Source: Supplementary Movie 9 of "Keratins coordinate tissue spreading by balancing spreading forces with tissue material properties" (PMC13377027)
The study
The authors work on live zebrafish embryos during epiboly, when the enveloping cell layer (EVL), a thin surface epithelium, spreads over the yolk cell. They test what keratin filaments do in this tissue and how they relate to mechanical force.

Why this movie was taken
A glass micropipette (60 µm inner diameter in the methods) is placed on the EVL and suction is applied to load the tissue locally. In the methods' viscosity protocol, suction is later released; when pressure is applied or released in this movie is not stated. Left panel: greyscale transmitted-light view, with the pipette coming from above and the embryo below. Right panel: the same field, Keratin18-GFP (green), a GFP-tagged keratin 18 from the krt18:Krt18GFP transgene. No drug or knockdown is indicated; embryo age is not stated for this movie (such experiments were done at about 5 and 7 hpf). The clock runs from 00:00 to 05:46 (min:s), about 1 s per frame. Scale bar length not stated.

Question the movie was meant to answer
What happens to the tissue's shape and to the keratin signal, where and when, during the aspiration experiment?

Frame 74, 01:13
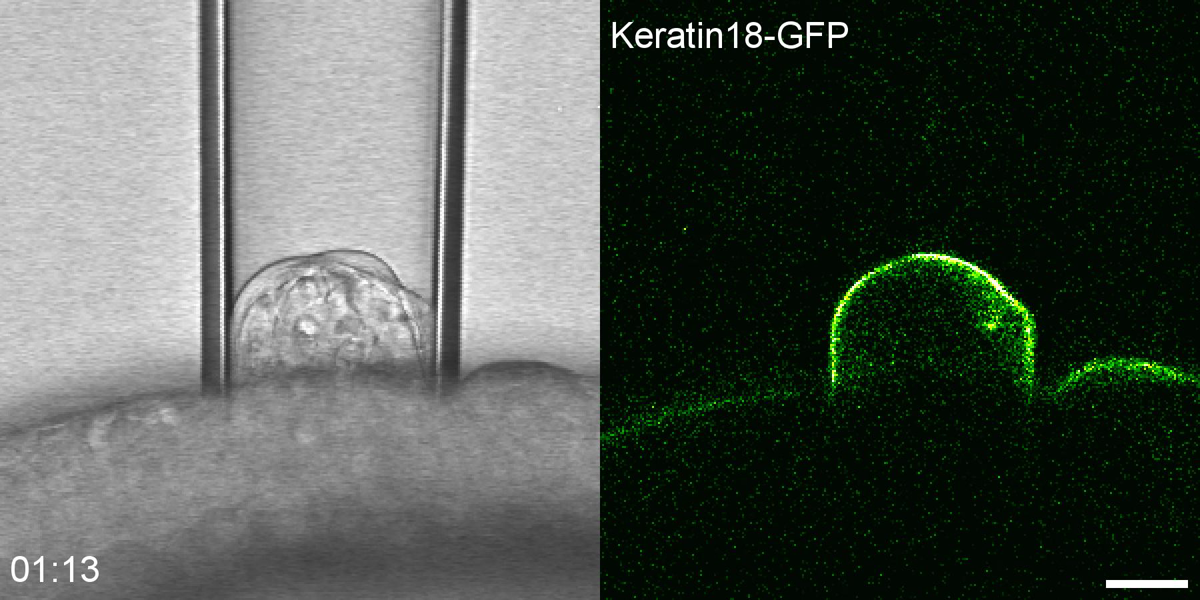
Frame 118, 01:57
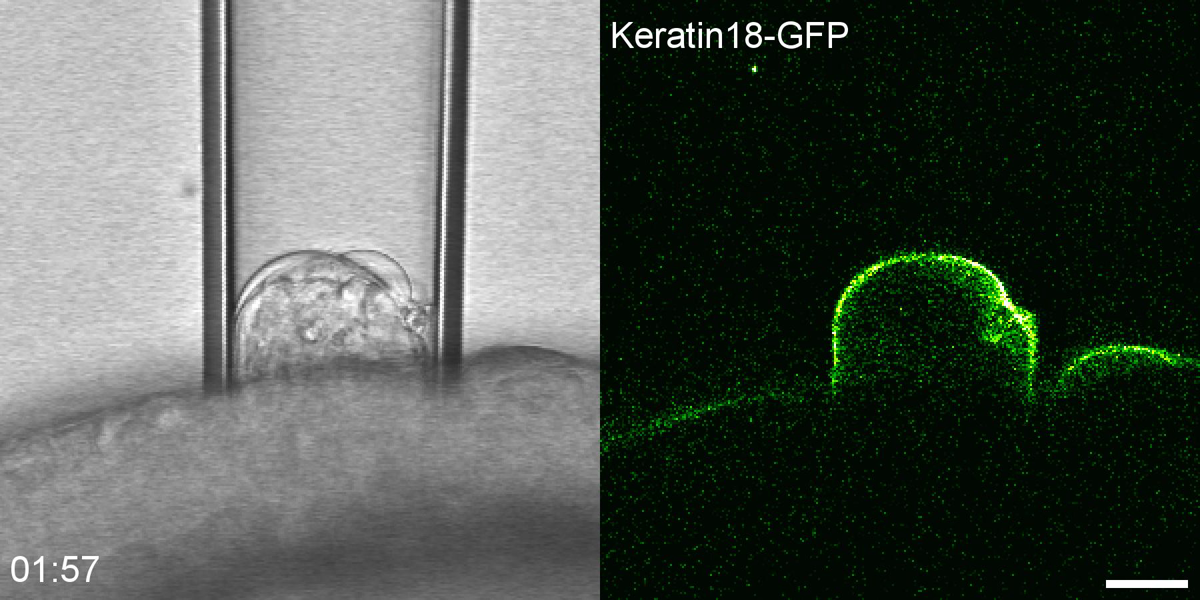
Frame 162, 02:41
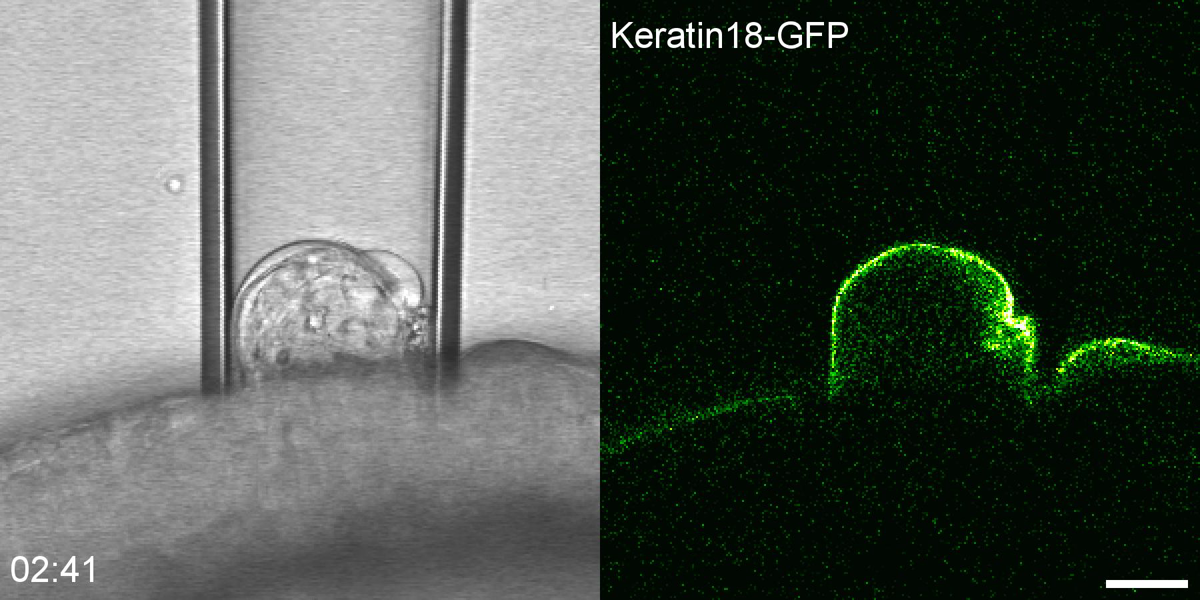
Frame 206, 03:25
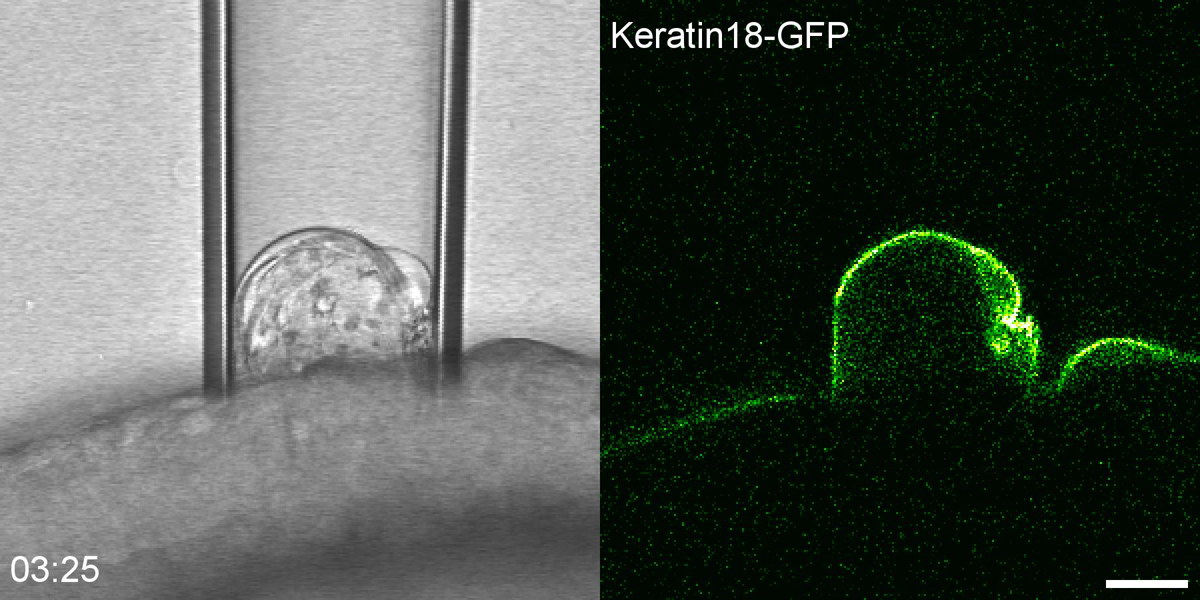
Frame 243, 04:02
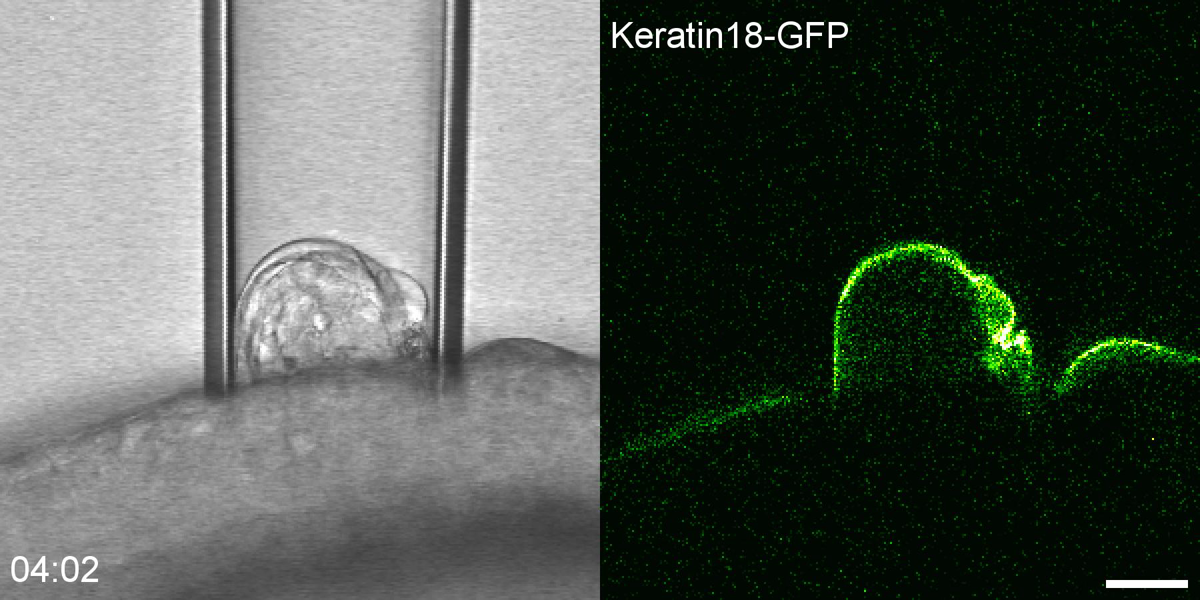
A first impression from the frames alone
Keratin18-GFP outside the pipette rises with the hump and stays high after unloading. Frames: the layer beside the rim brightens about 2.6-fold from 00:35 to 01:13. It is still that bright at 05:43, more than 1.5 min after recoil began, although the hump has lost more than half its height, and it remains much brighter than the opposite flank. At the same height it is brighter on the way down than on the way up. This hysteresis argues against curvature alone and against a general rise in detected signal. Inference: keratin may have been bundled, moved to the cortex or concentrated in cells next to the loaded patch, a short-term memory of load outside the directly aspirated cells. Sheet compaction, or a lasting tilt that keeps the layer edge-on, remains possible. A rise in under a minute is too fast for new synthesis.

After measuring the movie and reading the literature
Bright keratin bulge beside a suction pipette persists
In the single embryo shown, on one of two sides, a roughly one-cell-wide bulge just outside a suction pipette became three to four times brighter for keratin and stayed bright after the tissue recoiled, but without a cell-volume marker or depth images we cannot tell more keratin from a squeezed or different cell coming into view.

What cannot be tested comes first. This movie has one keratin marker in one optical plane, one embryo, and a response on one of two sides (1 of 1 aspiration movies). Whether cells gained or rearranged keratin needs a volume marker and depth images, so cause stays open.

What is seen: beside the rim the surface epithelium rises into a hump. Its keratin signal, summed across the layer, drops from about 1110 to 650 as tissue meets the pipette, then climbs to 2340 by 01:13 and 2860 by 03:25. It is still about 2700 at 05:43, over 100 s after recoil began. The opposite flank averages 624 early and 555 late, although its edge nearest the rim rises and largely falls back. Background and the far-right end are steady, so this is not a detector effect.

The hump's reported loss of more than half its height is mostly the whole embryo surface sinking; against its own base it loses about 29% by 05:42. Judged against local shape, hysteresis is modest: 1.17-fold at equal relief, 1.29-fold at equal curvature. In the last four frames relief halves, yet 0.89 of the signal remains when the sliding hump is followed. That counts against an optical or curvature-only account, and fits either retained keratin or bright material that has entered the plane.

I favour the latter. The bright domain is about 30 µm wide, roughly a cell, with a sharp edge. It brightens about ten times faster than tissue slides in the plane. In the same seconds the texture below it loses its identity, while the other side stays trackable, and the hump shows a double contour. In Movie 10, unablated surface cells differ in keratin, and keratin density rises 1.44-fold as area shrinks to 0.59. Neither factor alone reaches the observed rise, and density and area correlate only weakly there, so this remains an inference. Stress-driven keratin gain outside the pipette stays a serious rival, at about 29%.

The source paper plots keratin only inside the pipette, where many traces stay raised after release. It says a 30 µm surrounding region was recorded and shows brighter cells outside the mouth in Fig. 2G, but I found no outside time course; Fig. 4 adds only viscosity. Beyond this paper, the nearest is a needle-pull study in which keratin fibres in neighbouring cells keep a minute-scale memory, read through cten. In stretched domes, cells outside the stretched region did not change. What is left as new is one outside time course, in one embryo, with its cause unproven.

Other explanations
A. Stress-dependent keratin assembly or bundling in cells just outside the loaded patch, slow to reverse (about 29%). For: inside-pipette keratin rises and decays slowly in the paper; brightening outruns in-plane flow; at matched curvature the layer is 1.29x brighter on the way down, and 0.89 of the signal remains while relief halves. Against: the left flank does not rise on average; the near-rim left rise largely reverses; the convex bulge may be slack rather than loaded; no volume marker.

B. Optical: the raised hump clears neighbouring tissue and pipette-edge shadow (about 9%). For: the right layer dims about 40% on meeting the rim, and is dimmest next to the glass. Against: signal stays at 0.89 when relief halves, and is 2260 at y 408 (frame 347) against about 900 at y 399 (frame 4).

C. Edge-on tilt or curvature alone (about 3%). Against: normal-integrated signal rose 3.6x, and curvature-matched signal differs up vs down.

D. New synthesis, gain change or splicing (about 1%): against timing, flat background and steady far-right end.

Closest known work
PMC13377027 (opened): nearest. Same assay and reporter; keratin rises on aspiration and decays slower than height. Differs: plotted inside the pipette; outside brightening only visible in Fig. 2G.
PMC6778260 (opened): a microneedle loads cells next to a sacrificial cell; cten leaves keratin fibres more slowly after longer stretch ('structural memory', minutes). Differs: cten, not keratin amount; cultured cells.
PMC13558057 (opened, passages): MDCK keratin-18-GFP domes; stretch-induced bundling persists after unstretching. Differs: hours; cells outside the dome footprint did not change, which speaks against an outside response.
Left as new: the minute-scale outside time course and its persistence, in one embryo. Other search hits seen as titles/abstracts only.

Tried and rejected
First ridge tracker clipped the hump at y 380 and gave nonsense for the right layer in frames 74-343; redone with a taller window. Rejected as sole causes: in-plane sliding (front speed), tilt or curvature, global gain (flat background). Hysteresis against lab height is misleading; recomputed against relief and against apex curvature following the hump. The second test went partly against my reading: hysteresis is modest but real, so I raised rival A and lowered the optical rival. Brightfield matching on the left (r about 0.90) was the positive case for trackable texture. Movie 10 optical-flow areas are approximate and degrade after about 60 s.

